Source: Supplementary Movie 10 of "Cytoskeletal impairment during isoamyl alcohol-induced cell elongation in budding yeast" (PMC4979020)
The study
The authors treat haploid Saccharomyces cerevisiae with isoamyl alcohol (IAA), a fusel alcohol already known to induce filamentous growth, and study microtubules, actin and the proteins that link them, partly by time-lapse imaging of GFP-tagged proteins in living cells.

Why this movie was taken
It is one of a pair, with and without IAA, following Myo2, a class V myosin that moves along actin cables. Strain BY24051 expresses GFP-tagged Myo2; bright signal in the single greyscale panel reports this protein, and cell outlines are faintly visible. Cells were pre-grown for 16 h with or without 0.25% IAA, then filmed on YPD agar with or without 1% IAA. The supplementary legend lists this movie as without IAA, but the main text's citation of another movie suggests the with/without order may be reversed, so the treatment is unsure. One frame every 2 min, 80 frames, printed clock 0 to 158 min. No scale is given for the movie.

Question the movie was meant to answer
Where is Myo2 in the cell as a bud grows, and does its location change over time?

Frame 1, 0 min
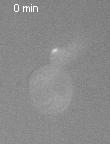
This budding yeast is growing in a polarized way, with Myo2 concentrated in a compact cap at one spot on the cortex of a small body that touches a large round cell, while the round cell carries only a faint, diffuse signal. Myo2 is a two-headed class V motor. From other work, formins at the bud tip and neck assemble actin cables that run back into the mother, and Myo2 walks along them toward the bud, hauling secretory vesicles as well as vacuole, mitochondria and other cargo, and helping to orient the spindle by pulling on microtubule ends through Kar9 and Bim1. Vesicles fusing under the cap supply membrane and wall-building enzymes, so the cap marks where growth is aimed. Typically, the motor stays at the tip during apical growth, spreads as the bud swells evenly, and moves to the neck for cytokinesis.

The movie asks whether this cell follows that sequence or keeps Myo2 at the tip, as prolonged filamentous growth would predict; its IAA treatment is uncertain. I see no neck band, which fits growth before cytokinesis. The body under the cap runs without a visible border into a faint, slender extension. The cap may therefore mark a bud just emerging from a small elongated cell resting against the round one, although a small bud on the round cell, overlapped by an out-of-focus neighbour, would look similar.

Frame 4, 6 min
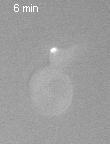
The cell keeps its growth machinery aimed at the same patch of bud cortex: Myo2 still forms one compact cap at the far end of the bud, with no spread around the bud surface and no band at the neck. Holding this spot is probably a dynamic balance, with motors continually arriving along actin cables while others let go and return to the cytoplasm, as known from other work. The cap looks brighter and fuller than at the start, which could mean more Myo2 is gathering there. However, it blurred almost completely at 2 min and returned sharp at 4 min as focus changed, so I would not read the gain as recruitment. The bud has not measurably grown in six minutes.

During that focus shift the neighbouring extension became clearer, which supports it lying at a different depth, though whether it is a separate cell remains open.

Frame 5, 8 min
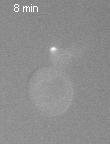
The cell is still directing growth to the same place: Myo2 stays in a single compact cap at the far end of the bud, with none visible along the bud sides or at the neck. The cap is a little smaller and dimmer than two minutes ago, with a faint haze just beneath it on the bud side. That haze could be motors and vesicles gathered under the cortex, but the whole field is darker and the bud outline softer, so a small focus change explains both equally well, and I would not call it loss or release of Myo2.

The cap's outer edge has moved outward at both steps since 4 min, by about one twentieth of the round cell's diameter in all, while the round cell has not moved that way. That is probably the start of apical extension, although the last step alone is small. Eight minutes of tip localization is still expected of an ordinary small bud, so it does not yet tell normal budding from filamentous growth.

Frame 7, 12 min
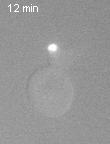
The cell is still building at one site: Myo2 stays packed at the far end of the bud, with none visible along the bud sides or at the neck. The cap is compact at 10 min, then much larger at 12 min and saturated over a wider area, so the dimming at 8 min was not a lasting loss of motor. More Myo2 arriving along actin cables could produce this gain within minutes, but the neighbouring extension fades as the cap brightens, the reverse of what happened at 2 min. That points to a focus shift toward the cap's plane, and saturation also widens its apparent size, so recruitment remains possible but unproven.

The faint signal tapering from the cap toward the neck may be cytoplasmic motors or vesicles near the tip, or simply glare. By 10 min, before the glare grew, the cap's outer edge had already moved outward by about 4% of the round cell's diameter. This continues the advance since 4 min, so the bud is now extending at its tip.

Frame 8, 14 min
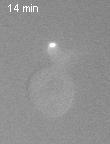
The bud still concentrates Myo2 at its growing end, and the motor now forms a flattened cap against the outermost cortex, as expected where it delivers vesicles to the membrane. Most of the shift in the cap's centre comes from losing the inner side of the 12 min blob. Motors may have left there, but reduced glare and sharper focus explain it more simply. The outer edge has nevertheless advanced again, by 2 to 3% of the round cell's diameter, even though the glare shrank. That matches the pace since 4 min, so I read it as new wall being added at the tip.

Beneath the cap, a small, faintly fluorescent rounded body is now visible, probably the bud with cytoplasmic Myo2. This weakens my suggestion that the taper at 12 min was only glare. The broader, faint extension seems to lie between this body and the round cell, so the bud may be growing from it rather than directly from the round cell, though their connections are not resolved. I see no Myo2 band at any junction.

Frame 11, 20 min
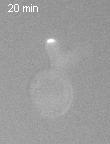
The bud is clearly extending at its tip, with Myo2 moving outward along with the growing cortex. The cap moves away from the round cell in similar steps at 16, 18 and 20 min, while that cell stays in place. The advance since 14 min is close to a tenth of the round cell's diameter and keeps the pace seen since 4 min. Myo2 now forms a broader, flattened crescent against the tip, as expected if vesicles fuse mainly there and new wall is added at the front. A haze beneath the cap at 18 min has largely gone by 20 min, so it could be a brief gathering of motors or just focus.

The bud can now be followed down as a narrow tube to the rounded end of the slender extension, which rests against the round cell. This supports my suggestion at 14 min that the bud grows from the extension, although overlap with the round cell leaves the junction unresolved. The slender shape fits sustained apical growth, but does not establish IAA treatment. No Myo2 band has formed at the neck.

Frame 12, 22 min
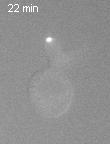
The bud is still growing from its tip, but Myo2 has drawn in from a broad crescent to a compact, rounder spot on the side of the tip facing away from the neighbouring extension. The spot's outer edge on that side stays almost where it was, while the other half of the crescent dims to a faint tail. Most of the sideways shift is therefore uneven loss or redistribution of motor along the cortex, not the whole cap sliding. In other work, the Cdc42 and polarisome patch that anchors actin cables can wander and refocus within minutes, and motors would follow it. If that is happening here, new wall would be aimed slightly to one side and the bud could bend. The bud outline has also softened, so a change of focus or tilt could contribute, and one frame cannot settle it.

The cap also lies slightly farther from the round cell, which has not moved, continuing the steady advance. Myo2 shows no neck band.

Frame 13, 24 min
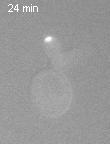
The bud keeps its growth site on the side of the tip facing away from the neighbouring extension, and Myo2 has spread there from a round spot into a short, slanted cap. The cap now reaches slightly farther down that shoulder, while the opposite shoulder carries only a faint haze. The outlines of the bud and the round cell are clearer than at 22 min, yet the cap is still off-centre, so defocus alone is a weaker explanation for the shift and a real move of the polarity site more likely. Actin cables probably now converge on this shoulder, with Myo2 delivering vesicles there.

The clearer bud outline shows a narrow tube whose outer half leans toward the cap side, as expected if new wall is added unevenly, though some of that lean may predate the shift. The cap's outward step is small on its own but fits the steady advance since 4 min. Myo2 has still formed no neck band, so the bud remains in apical growth.

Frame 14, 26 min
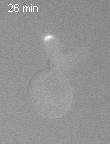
The bud is still growing from its tip, and Myo2 has spread from a thick, short spot into a thinner, curved cap that follows the rounded cortex. Its end on the shoulder away from the neighbouring extension stays in place, while the other end reaches slightly back over the apex. This weakens my view at 24 min that the growth site had really moved to that shoulder. The polarity patch may instead be alternating between tight and spread forms around the tip, with actin cables and Myo2 following it, which would limit any bend.

The cap's outer edge has also moved slightly farther from the round cell. The step matches the steady pace since 4 min, close to 1.4% of the round cell's diameter per minute, so continued addition of new wall is the likely cause. The cap is dimmer, but focus has changed at the round cell's edge too, so I would not infer loss of motor. Myo2 shows no band at the neck.

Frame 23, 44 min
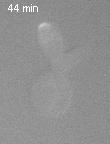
The bud grew steadily from its tip over these 18 minutes, and Myo2 travelled outward with the advancing cortex. The cap ended about 30% of the round cell's diameter farther out, well beyond any small drift of that cell. On the way Myo2 tightened into a spot, spread into a crescent, shrank to a spot again, and now forms a thin crescent over the tip. This supports a polarity patch that alternates between tight and spread forms, though focus changes could add to it. The cap has kept to the side away from the neighbouring extension, so my idea at 26 min that alternation would limit bending now looks weaker.

The bud also looks wider, with a rounded outer half and narrower base that meets the slender extension. Some new wall was probably added behind the tip, although sharper outlines exaggerate the gain. The cap is dimmer, which could reflect bleaching, focus or motors spread over more cortex. Without a neck band or even cortical spread, Myo2 remains in its apical growth position.

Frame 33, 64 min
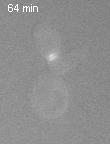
The cell has stopped aiming growth at the bud tip and moved Myo2 to the division site. The tip cap, still bright at 46 min, spreads slightly along the cortex at 48 min and has gone by 50 min, while the bud outline stays visible, so defocus alone is unlikely. A faint trace at the bud's base becomes a line right across it by 52 min. By 58 to 60 min its signal has about doubled and concentrated toward the middle, with the bright part about a third shorter. That fits delivery focusing on an ingrowing septum, although the faint ends persist and focus could contribute. From 62 min the bar widens, and by 64 min it looks like two parallel lines, probably Myo2 on either side of a forming septum, near the limit of resolution.

In other work, mitotic exit redirects actin cables to the neck, where Myo2 is needed to bring the septum-building chitin synthase Chs2 [PMC5895073]; a different myosin, Myo1, drives ring contraction. This cell therefore does not hold Myo2 permanently at the tip, but that does not settle its treatment.

The bar lies clear of the round cell, where the bud meets the slender extension, so the extension is most likely the true mother.

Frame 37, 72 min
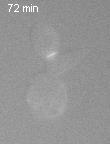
Myo2 is still at the division site, but its double bar has become a single thin line, so the motor has probably left one face of the septum before the other. Two strands are still visible at 66 min, which strengthens the reading of Myo2 on both sides of a septum. The signal blurs at 68 min along with the cell outlines, and by 70 to 72 min one strand sharpens with only a faint haze on the side away from the bud. Judged against both the bud and its slender mother, the remaining line lies about where the bud-side strand was. The bud side therefore probably kept its motor longer, although a change of focus or tilt could still hide one strand.

The remaining line is longer than the concentrated bar of 58 to 64 min and close to the full width first seen at 52 min. Myo2 is therefore not following a ring as it closes; it more likely covers a septum face, bringing material for the septum or for separation. In other work, separation uses hydrolases controlled by Ace2 [PMC4884668], which localizes specifically to the daughter nucleus [PMC7648576]. Neither cell shows a new Myo2 cap yet.

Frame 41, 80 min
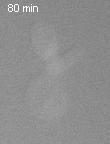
Myo2 is leaving the division site, probably because the septum is nearly complete and the actin cables feeding this site are being taken down. The line dims and breaks up from 74 to 78 min, while the bud outline stays readable, so dispersal fits better than defocus for that stage. By 80 min only a diffuse glow remains at the bud's base. That could be motor released into the cytoplasm, but every outline is soft by then, so I would not date the final loss. The line fades without shortening steadily toward its centre, again unlike a contracting ring.

The end of the extension now shows as a rounded body pressed against the septum, supporting it as the true mother. A small Myo2 spot appears there at 74 and 76 min, beside the round cell, then blurs. It could be a new polarity site close to the last division, as axial budding of haploids would predict, but it is too faint and brief to call a bud site. I cannot yet see separation.

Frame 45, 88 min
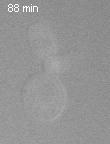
Myo2 has now left the division site, and the former bud appears to be in an unpolarized interval after cytokinesis. The glow at its base fades from 82 to 84 min, and its remaining signal is faint and spread through the cell. Focus is poor through 86 min, but at 88 min the round cell's edge is sharp and there is still no line between bud and mother, which makes real dispersal more convincing than at 80 min. In other work, actin cables lose their shared direction early in G1, so motors spread out until Cdc42 picks a new site.

The mother may be repolarizing first. At 88 min a soft patch of Myo2 appears in its rounded end, near where the brief spot lay at 74 to 76 min. That would fit a mother restarting growth before its smaller daughter, but the patch is diffuse and seen in one frame, so it could be out-of-focus cytoplasm. The two cells still touch, so separation remains unresolved.

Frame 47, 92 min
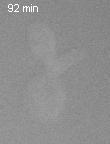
Neither the former bud nor its mother has visibly repolarized: Myo2 still looks faint and spread through both cells, with no cap on either and no line at the old division site. The soft patch in the mother's rounded end dims at 90 min and is gone as a distinct patch by 92 min, when the slender rest of the mother comes into view and the round cell's edge blurs. A change of focal depth therefore explains it best, and my 88 min suggestion that the mother was repolarizing first now looks weaker. The patch was probably cytoplasmic Myo2 in the end of a tilted, elongated cell, although a weak polarity site that failed to hold would also fade.

The unpolarized interval has probably continued, but a small new cap could be hidden in this focus. The two cells still meet at the former neck, so I cannot tell whether the septum has been cut.

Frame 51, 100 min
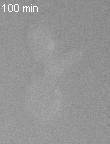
The former bud and its mother are probably still in the unpolarized interval after cytokinesis, with Myo2 spread faintly through both and no lasting cap. At 94 min the outlines of the former bud, the slender mother and the round cell are all readable, yet no cap or neck line appears. That weakens my 92 min worry that defocus was hiding a new site, at least for a bright one, although bleaching could make a small cap hard to see.

The former bud is slightly brighter near its base at 96 and 98 min, then on its flank facing the mother at 100 min. The patch is weak and does not hold one place, so I read it as uneven cytoplasmic Myo2, perhaps excluded from a vacuole, or focus change. A polarity site still searching for a position is possible, but would need to persist and sharpen. The two cells still appear to touch, leaving separation unresolved.

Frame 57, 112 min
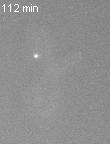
The former bud has ended its unpolarized interval and chosen a new growth site. A weak Myo2 patch near its base at 102 min becomes a distinct spot by 104 min, on the flank away from the slender mother, and holds that place through 112 min. This persistence sets it apart from the earlier patches. The one facing the mother at 100 min lay elsewhere, but the one at 98 min lay almost on this spot before vanishing, so it could have been a first, failed attempt. In other work, G1 Cdk activity and Cdc42 assemble such a patch, and formin-built actin cables then bring in Myo2 and vesicles before a bud emerges.

The spot appears quickly, then changes from a broad oval to a tighter, rounder focus. That fits a patch condensing, although focus could add to the brightness at 112 min. Its position near the old neck suggests axial budding, as in ordinary haploids, rather than growth from the far tip, but does not settle treatment. I see no bud outgrowth yet, and no matching spot in the mother.

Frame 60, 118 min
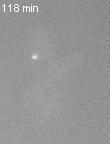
The former bud is holding its new growth site and may be starting to push out a bud there. Myo2 stays in one focus near the old neck and ends slightly farther from the cell body. Most of that shift comes between 116 and 118 min, when the focus also gains a brighter outer edge with a haze behind it. That is what a cap on a tiny bud would look like, with vesicles fusing at the front and motors arriving behind. In other work, septins form a ring around such a site, and the wall then yields locally. However, the cell outlines are too faint to rule out drift, and no bud outline is visible, so emergence remains probable rather than shown.

The focus looks larger and softer at 116 min, probably from defocus rather than motor loss. A faint streak runs inward from it in that frame only, more likely a cell edge than a Myo2-coated actin cable. The mother shows no new Myo2 focus.

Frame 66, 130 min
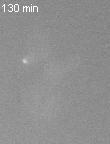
The former bud is now growing a bud of its own, and Myo2 rides outward at its tip. The motor cap moves away from the parent cell through most of the interval, ending nearly two cap widths farther out, while the faint cell bodies show no comparable drift. That makes outgrowth much more convincing than at 118 min, although the new bud's wall is still not clearly resolved. At 128 min a small rounded haze lies behind the cap, probably the young bud's cytoplasm, with motors and vesicles arriving from the parent.

The cap broadens and dims at 124 min, then tightens again by 130 min. The polarity patch may be loosening and refocusing as in the first bud, but defocus could look the same. The lower brightness by the end could also be bleaching. The path curves slightly, which could mean growth is being re-aimed at the tip, but the cells have begun to drift a little in the same direction, so I would not rely on it.

The mother still shows no Myo2 focus. Mothers usually rebud before their daughters, so her site may simply be out of focus.

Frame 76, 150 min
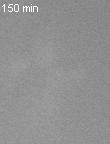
The new bud keeps extending from its tip, and Myo2 stays at that front until at least 146 min. By then the cap lies about two cap widths farther from the parent, even allowing for movement of the cells, while a fan of fainter signal lengthens behind it. That fan is probably cytoplasmic Myo2, with motors and vesicles arriving from the parent, and it marks a bud that is now slender. The sideways part of the cap's path, mostly before 136 min, is matched by a similar shift of the faint cell bodies. Drift explains most of it, so the bud has probably kept growing nearly straight.

By 150 min the cap is gone and only a faint, broad haze fills the bud. Motors may have dispersed as growth turned even around the bud, but the cap also nearly vanished at 144 min and returned as a faint crescent at 146 min. Defocus on top of bleaching is thus the safer reading. No neck band or mother focus is visible, though a weak one could be missed.

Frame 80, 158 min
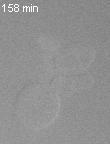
The cells probably continued their cycle, but Myo2's position can no longer be followed. Between 152 and 154 min the former bud swings aside by about half the round cell's diameter, while the round cell stays nearly in place. The chain has probably tipped or rotated where it rests against the round cell, so the young bud may have left the focal plane. From 152 to 156 min outlines and motor signal are almost lost. At 158 min the round cell's edge sharpens and two rounded ends reappear beside it, yet no clear cap returns. A faint haze, probably the young bud in its new position, is barely brighter at one outer edge, no more than the noise. Bleaching contributes too, since the round cell's diffuse signal had fallen to less than half by about 150 min. Myo2 could also have spread as growth became even, or the cap could lie at another depth. The two rounded ends meet at a faint cleft, possibly the former bud and its mother, but this does not prove separation.

The last reliable position is therefore the new bud's tip at 146 min. Across the movie, Myo2 moved from tip to division site, dispersed, then gathered at a new site and tip. Its location follows the cell cycle, but that alone cannot settle IAA treatment.

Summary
Myo2 carries secretory vesicles along actin cables, so its location shows where the yeast is building wall. The bud was at most just emerging at 0 min and extended steadily from its tip from about 4 to 46 min. Myo2 stayed at the front as a spot or crescent and moved outward with it. The cap spread slightly at 48 min and was gone by 50 min. Myo2 formed a line across the bud's base by 52 min, concentrated toward the middle by 58 to 60 min, appeared double at 62 to 66 min, and remained as one longer line at 70 to 72 min. This fits vesicle delivery to a septum, where, in other work, mitotic exit redirects the cables. The line broke up from 74 min, and from about 84 to 100 min Myo2 was diffuse with no lasting cap. A focus then appeared in the former bud near the old neck at 102 to 104 min, and moved outward at a new bud's tip from about 118 min until at least 146 min. The true mother is most likely the slender cell beside the bud, not the round one. The cells swung aside at 152 to 154 min. Separation was never resolved.

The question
Myo2 sits at the growing bud tip, and its location clearly changes over time. The 0 and 20 min frames show the tip cap, 64 min the division site, and 100 min the dispersed state; 104 to 146 min show the new site and its outgrowth. The movie answers this clearly for the first bud and partly for the second, because bleaching, poor focus and the late swing leave Myo2's position uncertain after 146 min. Even cortical spread before division was brief or absent, though a weak phase could be missed. The paired movie shows the same order, with tip signal to 54 min, a neck signal from 58 min and a new focus at 84 min. One cell per uncertain treatment cannot show what IAA does: the slender shapes hint at filamentous growth, but the tip-to-neck cycle also occurs in ordinary budding.

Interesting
The division-site signal looked double, then single, with the remaining line where the bud-side strand had been. This could mean the daughter maintains delivery to its face of the septum after the mother stops. I am unsure, because tilt could hide one strand. The earlier concentration toward the middle may follow septum ingrowth. Z-stacks with a septin marker and a membrane marker would test both, ideally also in cells lacking the daughter-specific factor Ace2.

The tip cap alternated between spot and crescent, often off-centre. The polarity patch may wander and refocus, steering growth. I am moderately sure the shape changed, but less sure why. Imaging Myo2 with a Cdc42-GTP reporter or Spa2 in z-stacks would separate patch dynamics from focus.

The former bud started a new site roughly 25 min after the neck line dispersed, while no site was confirmed in its mother. A long daughter may already be large enough for a short G1, as known in filamentous cells. I am fairly sure of the daughter's timing, but not of the mother's delay. Whi5 and Myo2 imaging with measured cell volumes, with and without IAA, would test it.

